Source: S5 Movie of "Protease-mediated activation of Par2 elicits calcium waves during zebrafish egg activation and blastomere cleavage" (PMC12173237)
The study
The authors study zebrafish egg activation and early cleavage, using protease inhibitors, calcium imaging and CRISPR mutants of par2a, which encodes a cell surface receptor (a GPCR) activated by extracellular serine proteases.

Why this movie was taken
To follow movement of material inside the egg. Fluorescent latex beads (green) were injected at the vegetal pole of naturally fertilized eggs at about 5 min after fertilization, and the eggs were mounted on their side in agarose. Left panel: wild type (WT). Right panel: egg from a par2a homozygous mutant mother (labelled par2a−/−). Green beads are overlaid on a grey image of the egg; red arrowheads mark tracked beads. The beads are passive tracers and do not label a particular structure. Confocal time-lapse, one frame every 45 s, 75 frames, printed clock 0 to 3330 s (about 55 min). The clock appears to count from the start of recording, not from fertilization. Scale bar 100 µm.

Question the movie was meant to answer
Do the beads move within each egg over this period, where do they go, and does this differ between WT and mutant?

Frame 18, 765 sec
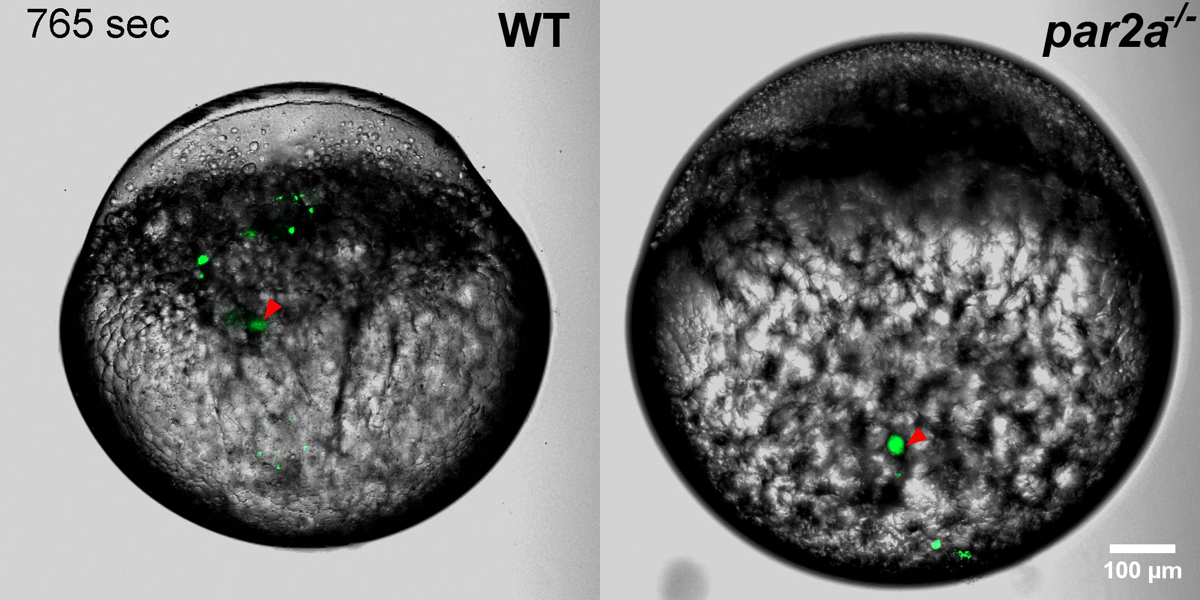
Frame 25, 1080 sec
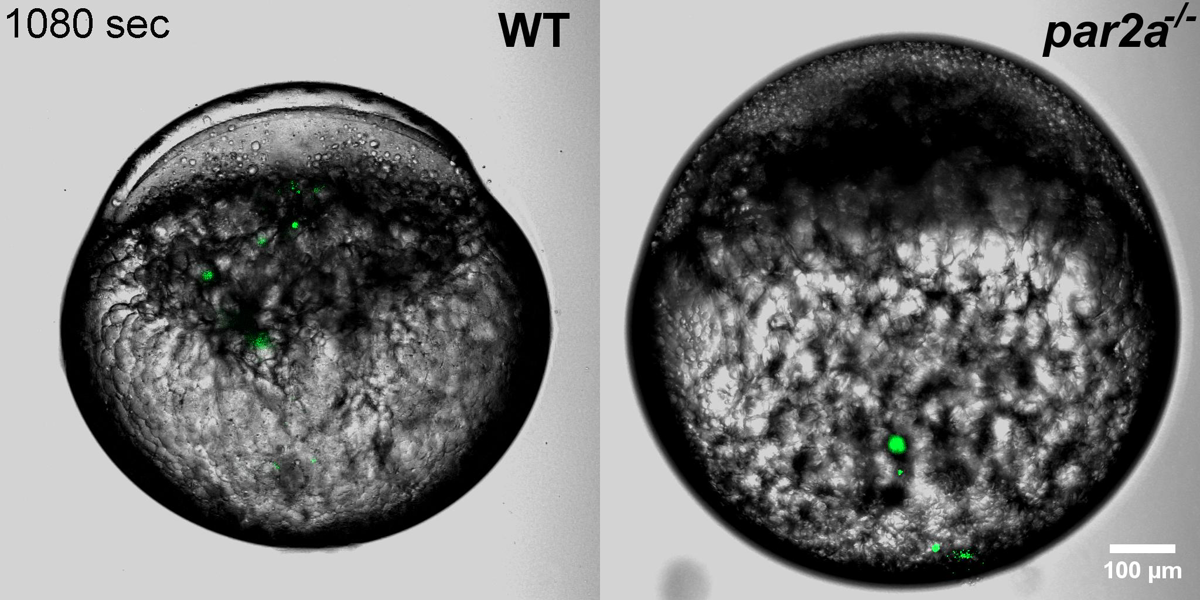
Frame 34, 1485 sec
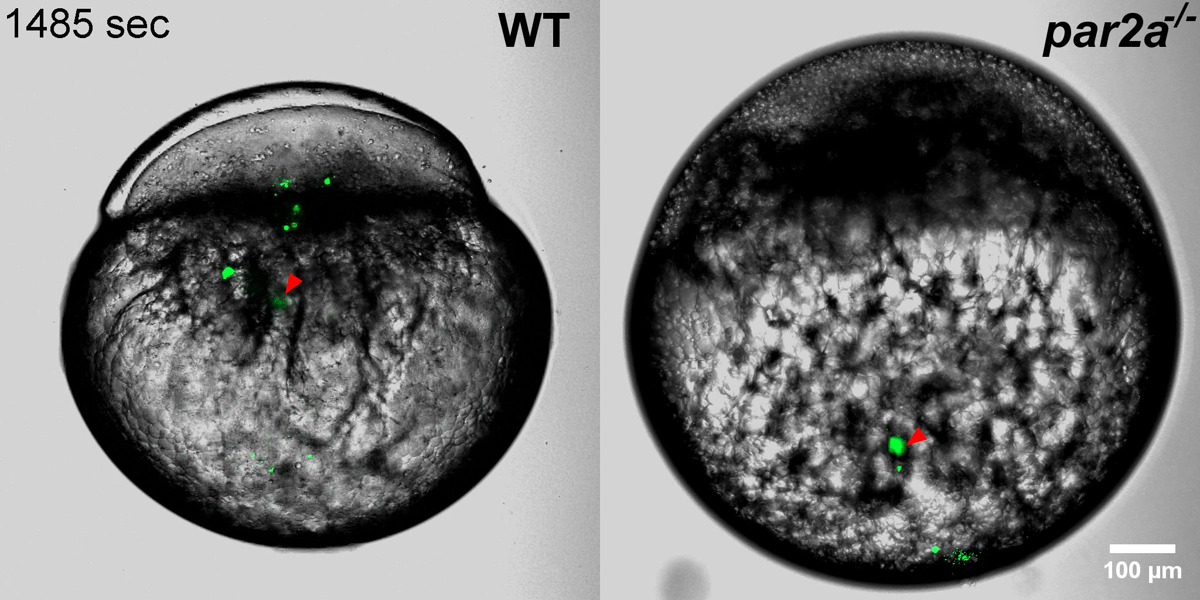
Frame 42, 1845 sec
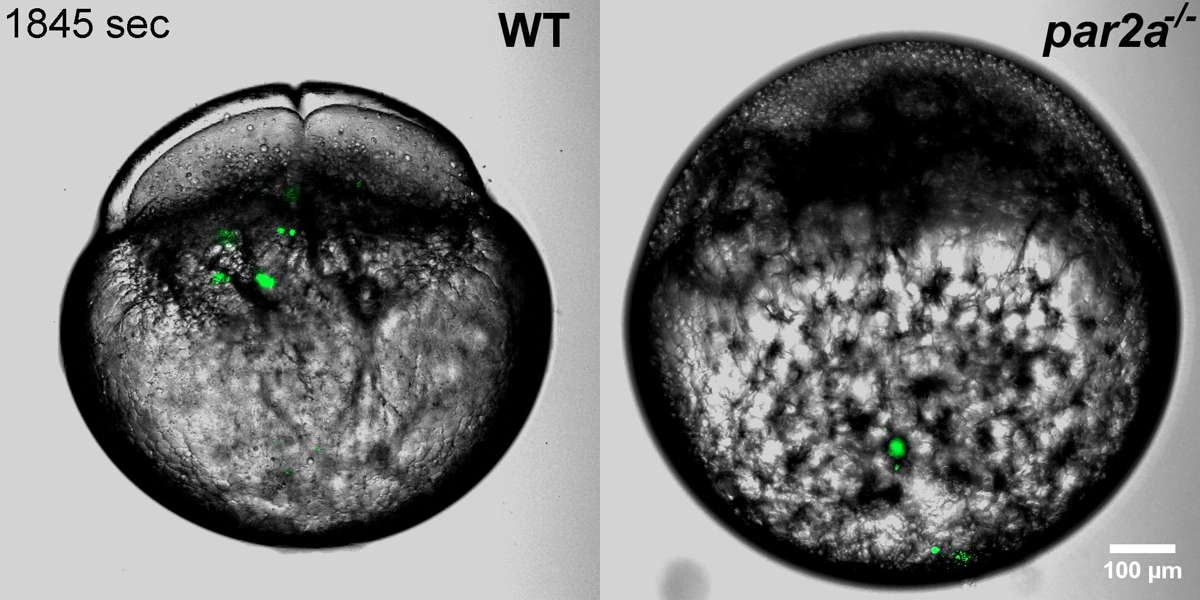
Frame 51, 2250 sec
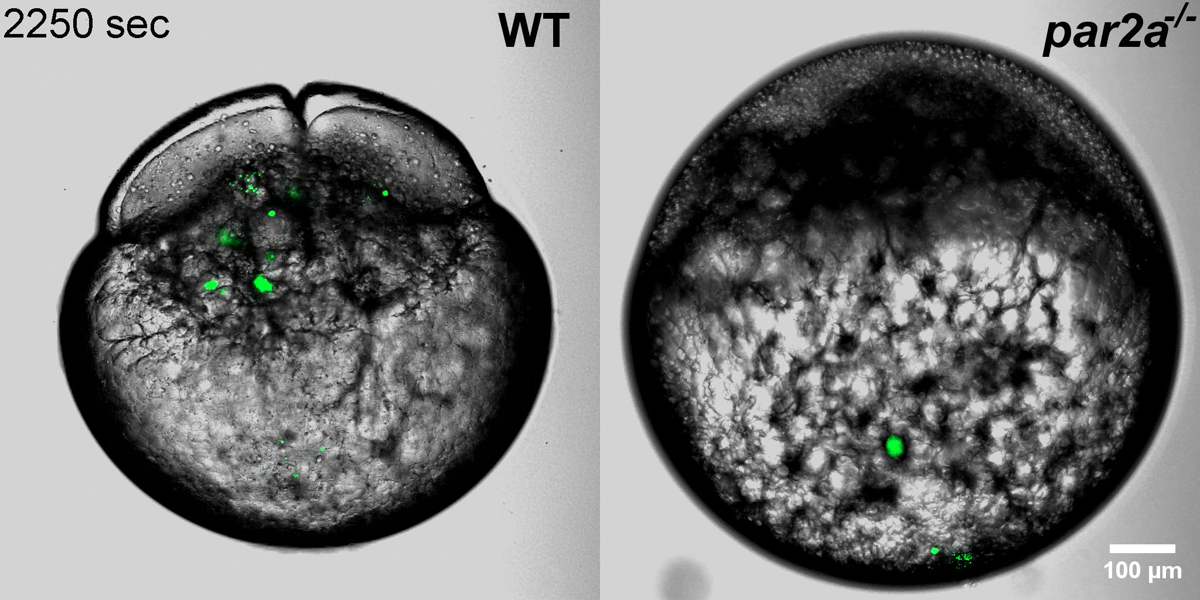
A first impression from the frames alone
The deep vegetal yolk squashes and stretches along the animal-vegetal axis. The notes call the deep beads nearly still or slowly sinking. Read as a triangle, they act as a strain gauge. At about 540 s the highest and lowest beads are well separated axially (very roughly 60 µm by eye). By about 945-1300 s they lie almost level. From about 1485 to 2250 s they separate again (roughly 45-50 µm). The highest bead sinks to about 1100 s, creeps up until about 1980 s, then sinks again during the third pulse. The vegetal yolk is therefore not passive or simply displaced downward. Its deformation is out of step with the mid-yolk clump, which moves in shorter bursts. Inference: slow elastic recoil, a vegetal cortical contraction, or a slow return flow could do this.

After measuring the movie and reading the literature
Deep egg yolk stretches unevenly around first cleavage
In one filmed normal zebrafish egg, the yolk near the bottom stretched toward the embryo end by roughly 40% around the first cell division while the neighbouring mutant egg hardly changed, but the earlier 'squash' was uneven and the beads exaggerated it.

Several needed tests could not be run or went against a wide claim: there is one mounted wild-type egg, one optical plane and no cytoskeletal label. A depth delay failed a bootstrap, and S4 does not support locking to the furrow.

In that egg the deep yolk does deform. The axial gap between the lowest and right-hand beads falls from 63 to about 11 µm by 1000-1125 s and returns to 38-42 µm by 1890-2430 s, close to the first reader's estimates. The outline is fixed to about 2 pixels at the bottom edge, so drift of the egg is unlikely.

The beads are not a uniform strain gauge. Bead C drops 28 µm in frames 13-19 over yolk texture that stands still. Texture gives a mean factor of about 1.05 for frames 13-25, but this hides shortening on the left (0.75-0.82) and lengthening on the right (1.18-1.23). The early squash is therefore local plus bead slip, the latter inferred. Bead A overtakes C near 1710 s and rises in the third pulse, so the 'highest bead' changes.

The clear event is one stretch, frames 33-45: 1.35-1.42-fold along the axis across three window sizes and present in both halves, with narrowing to 0.92 across. The same method recovers artificial stretches accurately and finds 0.99-1.03 in the mutant. The third cycle shows little net strain (1.01-1.06).

The likely cause is pulsed streaming. Central yolk rises while lateral yolk moves the other way, and speed falls to zero at the vegetal wall; upflow then stretches the yolk between. Deep strain is in step with yolk just above it. It lags the clump by about 4.5 minutes, but over two cycles, and left-right asymmetry explains much of the apparent delay. What drives the flow is untested.

In S4, both wild-type eggs show significant stretches; repeated shortening is clear only in the unfertilized one, and mutants show weaker or isolated events. Fertilized stretch at 30-40 minutes precedes the furrow.

The paper reports net bead distance only, in Fig 2E-F and S5 Fig G. Two-phase segregation with axial streamers is known (PMC11302925). What remains new is a strain measurement in one egg. Vegetal cortical contraction has no support; elastic recoil cannot be separated from return flow.

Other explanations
1. Bead slip or depth change. For: C's 28 µm drop with still texture, A's rise far above texture prediction; triangle area 1247, 170, 1480 µm² is not conserved. Against: texture alone stretches about 1.4-fold in f33-45. About 75% as the main cause of C's early drop; about 15% as the whole explanation.
2. Identity swap. For: A gap f22-33, C lost f67-68, satellites near C f15-17. Against: C is continuous f13-67. About 15% for some segment.
3. Tilt, drift or global defocus. Against: fixed outline, flat sharpness, still mutant beside it. About 10%; local out-of-plane flow stays possible and the left-right difference could be a slight roll.
4. Vegetal cortical contraction. Against: bottom edge moves at most 2 px, texture speed near zero at the wall. No label. About 5%.
5. Elastic recoil. For: backflow at f19-29 follows the long first upflow. No force test, cannot be separated from return flow. About 15%.

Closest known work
PMC11302925 (opened) is nearest: zebrafish cytoplasm segregates in slow (20-30 mpf) and fast (30-40 mpf) flow phases through axial streamers. Same process; new here is only a measured deep-yolk strain, in one egg. PMC10284390 (opened): animal-to-vegetal bulk actin gradient and actomyosin flow in oocytes, analogous to fertilized eggs; earlier stage, flow near the animal pole. PMC12916326 (opened): cell-cycle stiffness changes in zebrafish blastodisc, not vegetal yolk. PMC13640693 (opened): bead-tracked cleavage flows in Xenopus extract and medaka embryos, not yolk. Not opened (not found by the search): Shamipour 2019 and Fuentes & Fernandez 2010; from memory they describe cell-cycle actin waves and episodic streaming with return flow, which would cover most of this. A lead, not a test.

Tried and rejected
Three-bead triangle as a uniform strain gauge: rejected. My first reading that texture shows no early squash: corrected, opposite strains in the two halves cancel in the mean. Depth-delayed burst or downward wave: not supported. Furrow-locked stretch: the S4 timing disagrees. Drift or defocus of the whole egg: rejected. 'Out of step' with local yolk flow: rejected, lag 0. S8: unusable view.

